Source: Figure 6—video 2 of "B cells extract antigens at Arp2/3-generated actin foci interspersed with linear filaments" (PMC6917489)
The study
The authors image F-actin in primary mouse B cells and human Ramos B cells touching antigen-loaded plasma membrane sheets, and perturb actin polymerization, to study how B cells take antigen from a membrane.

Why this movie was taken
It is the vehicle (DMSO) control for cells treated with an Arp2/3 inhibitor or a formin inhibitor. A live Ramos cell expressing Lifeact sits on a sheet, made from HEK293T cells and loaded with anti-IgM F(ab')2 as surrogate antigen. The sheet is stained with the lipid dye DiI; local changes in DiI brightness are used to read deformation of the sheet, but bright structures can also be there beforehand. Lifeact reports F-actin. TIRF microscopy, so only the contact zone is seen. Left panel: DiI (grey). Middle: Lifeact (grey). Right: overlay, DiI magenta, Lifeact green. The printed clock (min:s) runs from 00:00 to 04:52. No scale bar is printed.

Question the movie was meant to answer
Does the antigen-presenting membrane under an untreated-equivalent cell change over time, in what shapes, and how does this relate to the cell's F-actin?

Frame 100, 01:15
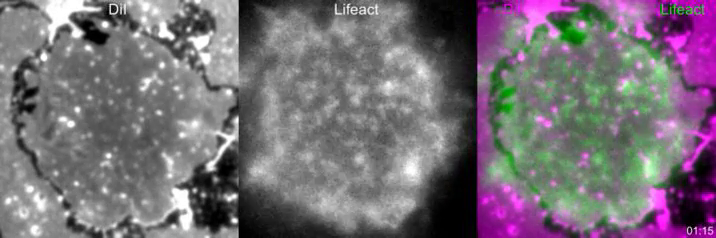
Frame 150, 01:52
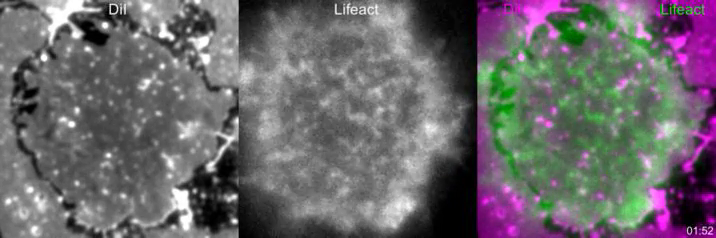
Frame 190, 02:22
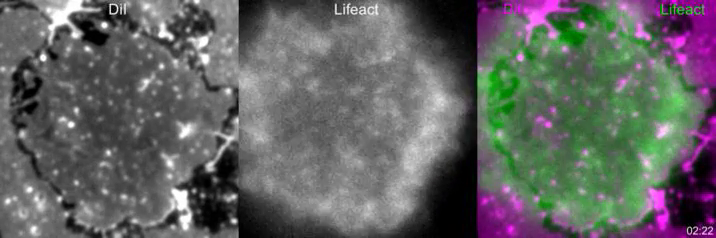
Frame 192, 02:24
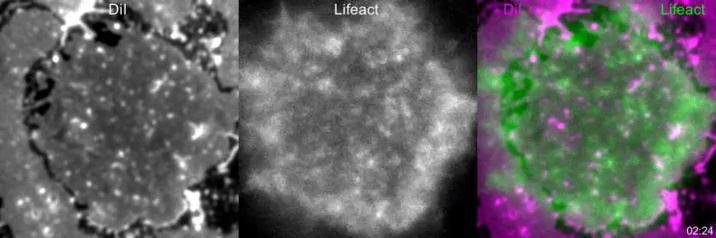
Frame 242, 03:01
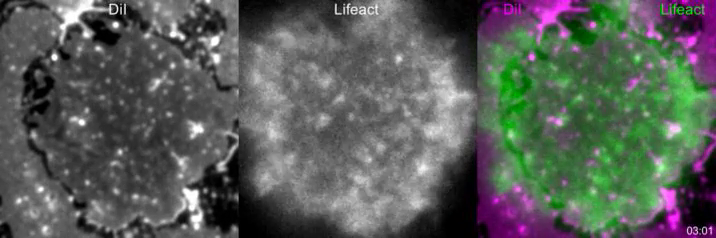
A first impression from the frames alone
One membrane fold forms, reshapes repeatedly and outlasts several actin bursts. Seen in frames: separate DiI spots link from about 00:57 into a star by 01:27. The fold alternates between wedge and lobed forms and extends an inward arm at about 04:07 to 04:22, while Lifeact condenses on it. The arm persists after that actin has dispersed by about 04:40. Actin is sometimes ahead of the shape change, sometimes with it and sometimes after it (the fold compacts at 03:51 to 03:57, before a distinct actin bar at about 04:00). Inference: the membrane may have a deformation memory, in which actin triggers or extends the fold and receptor-antigen crosslinks, adhesion or curvature-binding proteins hold it. Alternatively, actin may be recruited to existing curvature.

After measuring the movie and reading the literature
Membrane fold outlasts three dips in actin
Under one B cell, separate bright spots in the antigen-bearing membrane join into a three-armed fold that stays through three of three partial dips in the cell's actin, but elsewhere newly pulled membrane is lost more often when actin fades, so a membrane 'memory' is not shown.

What could not be tested comes first: no acute actin removal and no antigen or curvature marker exist in these movies, so neither the cause of this fold nor what holds it is known. One test also went against my first reading (below).

What is seen is one membrane deformation in one cell. Near the right edge of the contact, two or three separate DiI spots join between about 1:03 and 1:27 into a three-pointed fold. Its raw DiI excess more than doubles by 2:30, while most other spots hardly change. At 4:14-4:30 a new arm grows inward, far above background change. The stage jump at 2:24 falls between these two events.

F-actin over the fold pulses. In 3 of 3 dips after the fold formed, Lifeact falls 13-20% and the fold's raw DiI changes by less than 10%. These are partial dips, not absence of actin. The fold is not unchanging: measured relative to its own peak it compacts, from 276 to about 150 px, and the new arm loses a quarter of its excess in the last 18 s.

Parts of the first account do not hold. Actin gathers on the hub, with little on the arm. No order of actin and shape change can be claimed: no lag beats a shifted control, although a synthetic 6 s lag is found.

Does the fold have a memory? DiI objects outside the contact are steadier than those under it, and in this cell DiI does not fall after 126 actin bursts, in a test that detects an injected effect. Both suggest slow relaxation without a special lock. But new DiI gains survive less often when actin drops: 15 of 27 against 119 of 178 in video 1, and 3 of 6 against 37 of 42 with CK666. This movie points the same way without significance, 7 of 11 against 33 of 38; SMIFH2 has too few events. So fresh deformations probably still need some actin, and only an established fold, here one, is seen to outlast its dips. Remaining actin is the main rival; a specific molecular lock is possible but unsupported.

The source paper describes spots, tubules and ridges, and assigns about 40% of pulling events to actin structures, counting overlap at any time. What appears to be this cell is its DMSO panel in Figure 6G, with the fold visible and unmarked. What is left as new is small: a single fold followed through three partial actin dips. Natkanski 2013, which may report lifetimes, could not be opened.

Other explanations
1. Remaining or out-of-plane actin holds the fold (about 0.25). For: dips are only 13-20%; Lifeact stays 1.07-1.16 times the ring in troughs; loss of new gains with actin loss in 2 of 4 movies. Against: hub DiI is flat or up while hub Lifeact falls from 2.08 to 1.48.

2. Specific deformation memory, a lock by antigen-receptor links, adhesion or curvature proteins (about 0.08). For: 3 of 3 dips survived. Against: cell-free structures also persist, the arm fades 25% in 18 s, new gains do not generally survive actin loss. No marker tests it.

3. Actin recruited to existing curvature as the sole cause (about 0.05). For: repeated flares at one hub; a shape-change peak at -3 s that misses significance (p=0.07). Against: no significant lag.

4. Artefact (about 0.02). Bleed-through does not fit, because Lifeact falls while DiI is maximal. The jump at 2:24 comes after the fold forms and before the arm. Sheet bleaching inflates normalised brightness and sheet-relative area, so it affects size estimates but not arm number or raw excess gain.

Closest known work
PMC6917489 (source, opened; the nearest): same cells, sheet, spots/tubules/ridges and actin association. Left as new: following one fold through three actin dips, and the separate count of whether gains survive actin loss.

PMC6599028 (opened, search-term passages): on antigen gels, specific antigen lengthens the life of actin patches that protrude into the gel. Same: repeated local actin at force sites. Differs: gel, and actin lifetime rather than persistence of the deformation.

PMC12107191 (opened, one passage; abstract in search): mobility of antigen in the presenting membrane changes force and extraction. Differs: no long-lived folds in the passage returned.

Natkanski 2013 (PMC3713314, tried, not in the open collection): known here only through the source paper, as invaginations on which actin continuously accumulates. It may hold lifetimes that I could not check.

PMC10787898 (abstract only): passive tubules in de-adhering HeLa cells; different process.

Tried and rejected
Checked: bleed-through, stage jump, doubled frames, bleaching, saturation. Fold lag tests with shifted null and synthetic control: no significant lag. Pooled Lifeact-DiI correlation over other spots: about 0.08 near zero lag. Burst-triggered DiI: no extra loss in main, CK666 or SMIFH2, somewhat more in video 1 (0.903 vs 0.956 at 30 s); injected control run for main only. Gain-triggered Lifeact: no clear actin lead in main, a modest rise with the gain in video 1 and CK666. Rejected by a check: my first reading that pulled membrane simply stays put. Limits of that test: events share one cell per movie, three thresholds tried, the other movies unregistered (drift within 2 px); in main the result depends on threshold (8 of 12 at >0.15, 5 of 7 at >0.3, p 0.11-0.67), SMIFH2 has only 12 events and shows no effect. Could not be run: acute actin removal, antigen or curvature marker, many similar folds.

